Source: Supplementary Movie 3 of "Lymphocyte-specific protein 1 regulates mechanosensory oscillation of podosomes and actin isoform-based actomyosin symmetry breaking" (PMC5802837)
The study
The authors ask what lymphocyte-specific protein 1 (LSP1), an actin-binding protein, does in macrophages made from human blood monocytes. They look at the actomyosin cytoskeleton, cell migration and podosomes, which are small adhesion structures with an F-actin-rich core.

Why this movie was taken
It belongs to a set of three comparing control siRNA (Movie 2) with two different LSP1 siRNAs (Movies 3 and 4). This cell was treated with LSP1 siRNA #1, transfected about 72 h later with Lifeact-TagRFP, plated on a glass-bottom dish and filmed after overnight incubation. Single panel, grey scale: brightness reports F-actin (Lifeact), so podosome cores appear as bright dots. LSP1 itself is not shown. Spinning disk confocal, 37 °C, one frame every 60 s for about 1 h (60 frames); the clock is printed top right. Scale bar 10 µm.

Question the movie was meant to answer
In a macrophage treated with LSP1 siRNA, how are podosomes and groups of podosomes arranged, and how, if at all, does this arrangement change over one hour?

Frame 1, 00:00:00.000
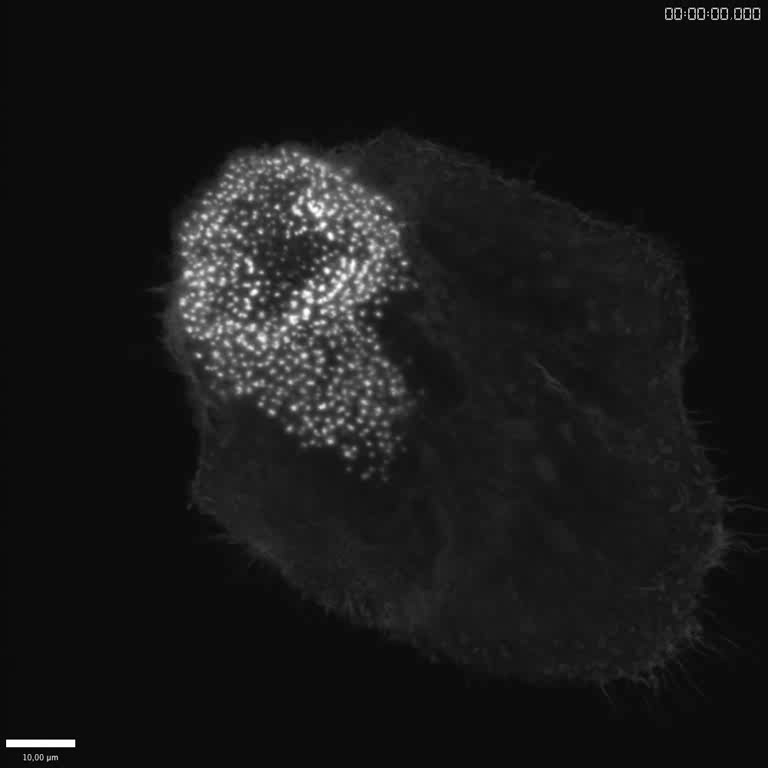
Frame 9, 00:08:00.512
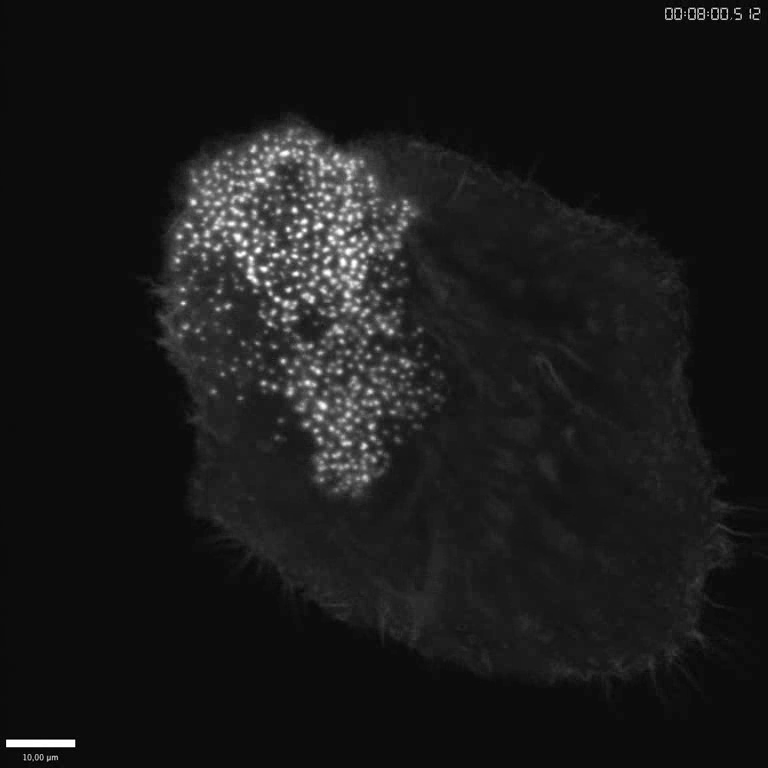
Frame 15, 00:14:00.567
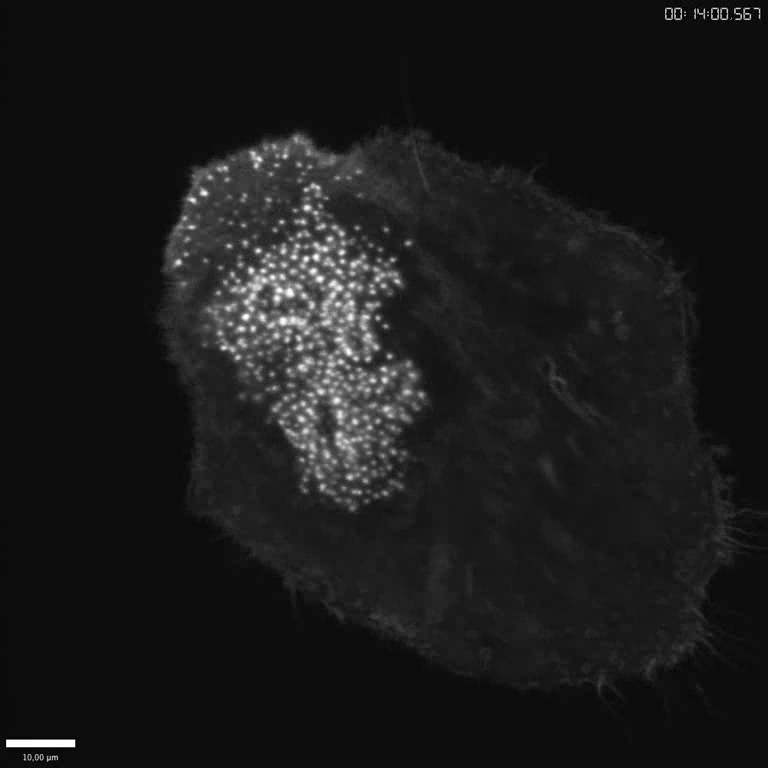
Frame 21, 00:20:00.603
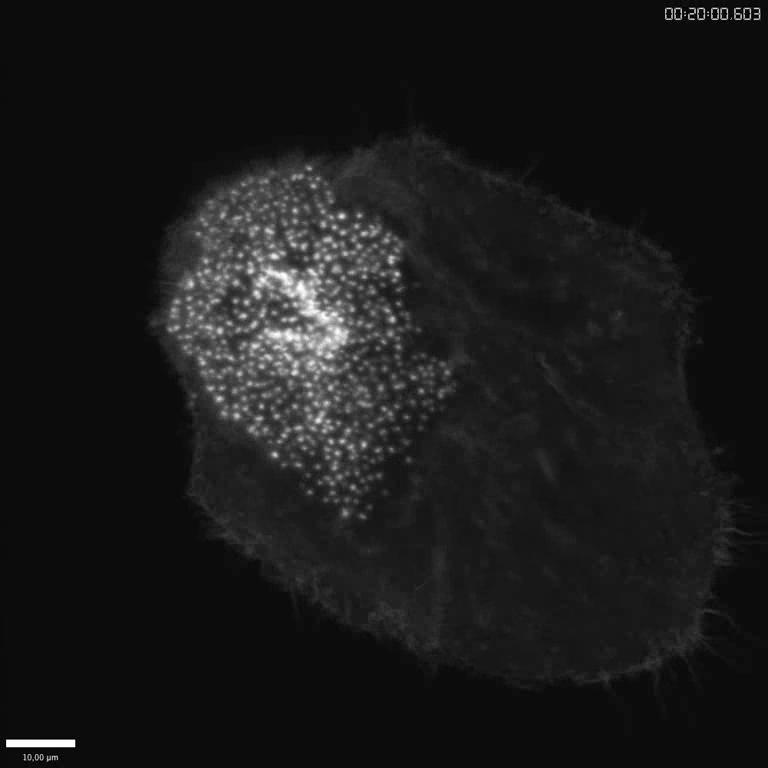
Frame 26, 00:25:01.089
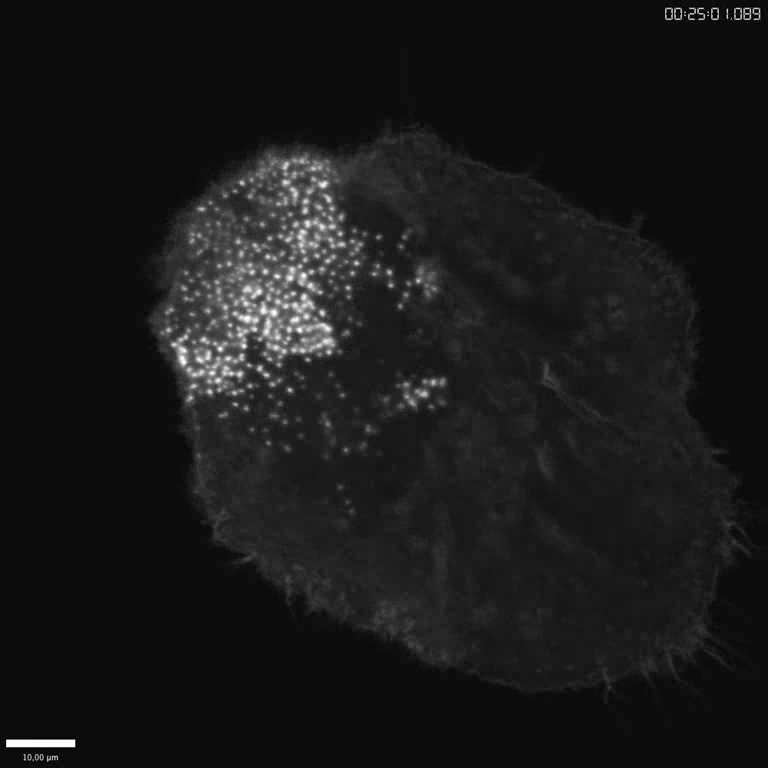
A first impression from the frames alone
The podosome group appears to run the same sequence twice, about 27-31 min apart. The notes treat the changes as irregular regional turnover and state that no fixed period is clear. Compared across the hour, two stretches look alike. At 3-6 min (frames 4-7) the cell has a hollow ring at the corner plus a dim, small-cored lobe nearly separated from it toward mid-cell. At 35-38 min (frames 36-39) it has the same pair in nearly the same places. In both rounds the corner of the cell edge becomes angular (10-13 and 37-40 min), marginal cores are lost within a few minutes (13-15 and 39-42 min), a diffuse haze remains, and the edge smooths into an actin-lined arc (15-17 and 42-45 min). The lag is about 31 min for ring plus lobe and about 27 min for collapse. The rounds then differ: the first keeps the lobe joined and rebuilds outward by 18-20 min, whereas the second isolates the lobe as a ring and reseeds only from about 51 min. This may be a slow whole-territory relaxation cycle (build, hollow, bud a lobe, collapse, retract) on top of the minute-scale turnover, a behaviour not described in the background. Two rounds cannot establish periodicity.

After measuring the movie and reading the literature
Macrophage adhesion field retreats twice, without proven cycle
In one LSP1-depleted macrophage, the cell corner carrying a field of actin-rich adhesion dots swelled and pulled back twice within an hour, but the two rounds differed in order and size and one hour of film cannot show a repeating cycle.

The test that would settle periodicity, several hours of film in several cells, cannot be run here. What follows is one cell and two episodes.

The first reader saw the podosome group of this LSP1-depleted macrophage run one sequence twice. Part is solid: in 2 of 2 rounds the edge over the corner field pushed out and fell back, the tip going from 28.9 to 22.5 µm and later from 32.5 to 23.2 µm, with fastest retractions about 28 min apart. The ring-plus-dim-lobe arrangement also returns. Drift, bleaching, saturation and repeated frames do not account for it.

The same-sequence claim fails on order and size. Retraction followed only 2 of 3 corner hollowings; the one at frames 17-19 simply filled in. The first loss took a fifth of the corner podosomes, the second nearly nine tenths. Frame 5 resembles frame 25 as closely as frame 36, and reversed stretches match as well as forward ones, so what recurs is mostly place. The edge autocorrelation is ordinary for smooth wandering (p 0.63). That test would have caught a strict 28-min clock in about 94% of trials, but a jittered one in only 25-52%. A strict clock is disfavoured; a loose cycle remains undecided.

None of 3 other movies shows two rounds: the second-siRNA cell changes territory one way, the control hardly moves, and an LSP1-overexpressing cell shows one field loss with an arc-shaped edge.

The best reading is irregular territory switching. At this corner podosome change leads edge movement by about a minute, but I cannot generalise it. Sharp marginal loss was followed by retraction in 4 of 15 sector-events in this cell, 5 of 6 in Movie 4 and 0 of 1 in the control, and the lead was absent in all 4 Movie 4 sectors tested. Cause, myosin involvement and dependence on LSP1 are untested.

The source paper shows this movie as a time-coloured merge in Fig. 2b and reports fast non-directional clusters, linking multiple protrusive sites to lower cortical myosin. Podosomes sustaining edges and protrusions collapsing without them, cluster movement by front assembly and rear dissolution and rosette fission are known. What is left as new is a description of two excursions in one cell: a new case of a known kind, of low interest unless longer films show recurrence.

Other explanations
1. Whole-territory relaxation cycle of about 28 min (first reader). FOR: two excursions about 28 min apart; ring-plus-lobe maps up to 0.92. AGAINST: retraction after only 2 of 3 hollowings, unequal losses, reversed matches as good, no third round, 0 of 3 other movies. A strict clock is disfavoured (test power 93-95%, p 0.63); a loose, jittered cycle is not excluded (power 25-52%). About 15%.

2. Favoured sites: the maps match because one corner and one lobe site are reused. FOR: frame 25 resembles frame 5 as well as frame 36 does. This is part of the preferred reading.

3. Drift, focus, bleaching or display artefact. AGAINST: checks. Under 3%.

4. Light dose or an outside trigger. FOR: no unilluminated control. AGAINST: control cells filmed the same way stay stable. About 10%; not testable here.

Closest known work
Nearest: PMC5802837 (source, opened): same cell; fast non-directional clusters and multiple protrusive sites. Left as new: only a description of two edge excursions about 28 min apart, in one cell.
- PMC5062568 (opened in passages): dendritic cell podosome clusters move by assembly in front and dissolution behind, with myosin IIA-dependent flow; no 28-min recurrence in passages read.
- PMC3037472 (opened in passages, review): podosomes sustain leading edges; without WASP or WIP, random protrusions rapidly collapse. Same principle, different perturbation.
- PMC5765046 (opened in passages): myosin-dependent podosome rosette fission, median 78 min between fissions, Src-transformed fibroblasts. Resembles lobe separation.
- PMC10202956 (opened in passages): podosome oscillations of 5-8 min with waves in clusters; much faster.
- PMC8942371 (abstract only, not opened): protrusion-retraction cycles and Rac1/RhoA.

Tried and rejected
- Mean-subtracted density autocorrelation: weak bump near 27 min that stays negative (-0.07).
- Ring detection by enclosed podosome-free area: too noisy; replaced by filled depth of smoothed intensity.
- Contour-angle corner sharpness: noisy, does not confirm the angular corner.
- Haze by low percentile: contaminated by dense podosomes; median edge actin shows no arc signal, so haze and arc are by eye only.
- All-sector edge/podosome correlation: within null in this movie.
- 1-min podosome lead: not found in Movie 4 or control.
- Marginal loss predicts retraction: 4 of 15, 5 of 6 and 0 of 1 sector-events; rejected as a general rule for this cell.
- Autocorrelation as a test of loose cycles: only 25-52% power.

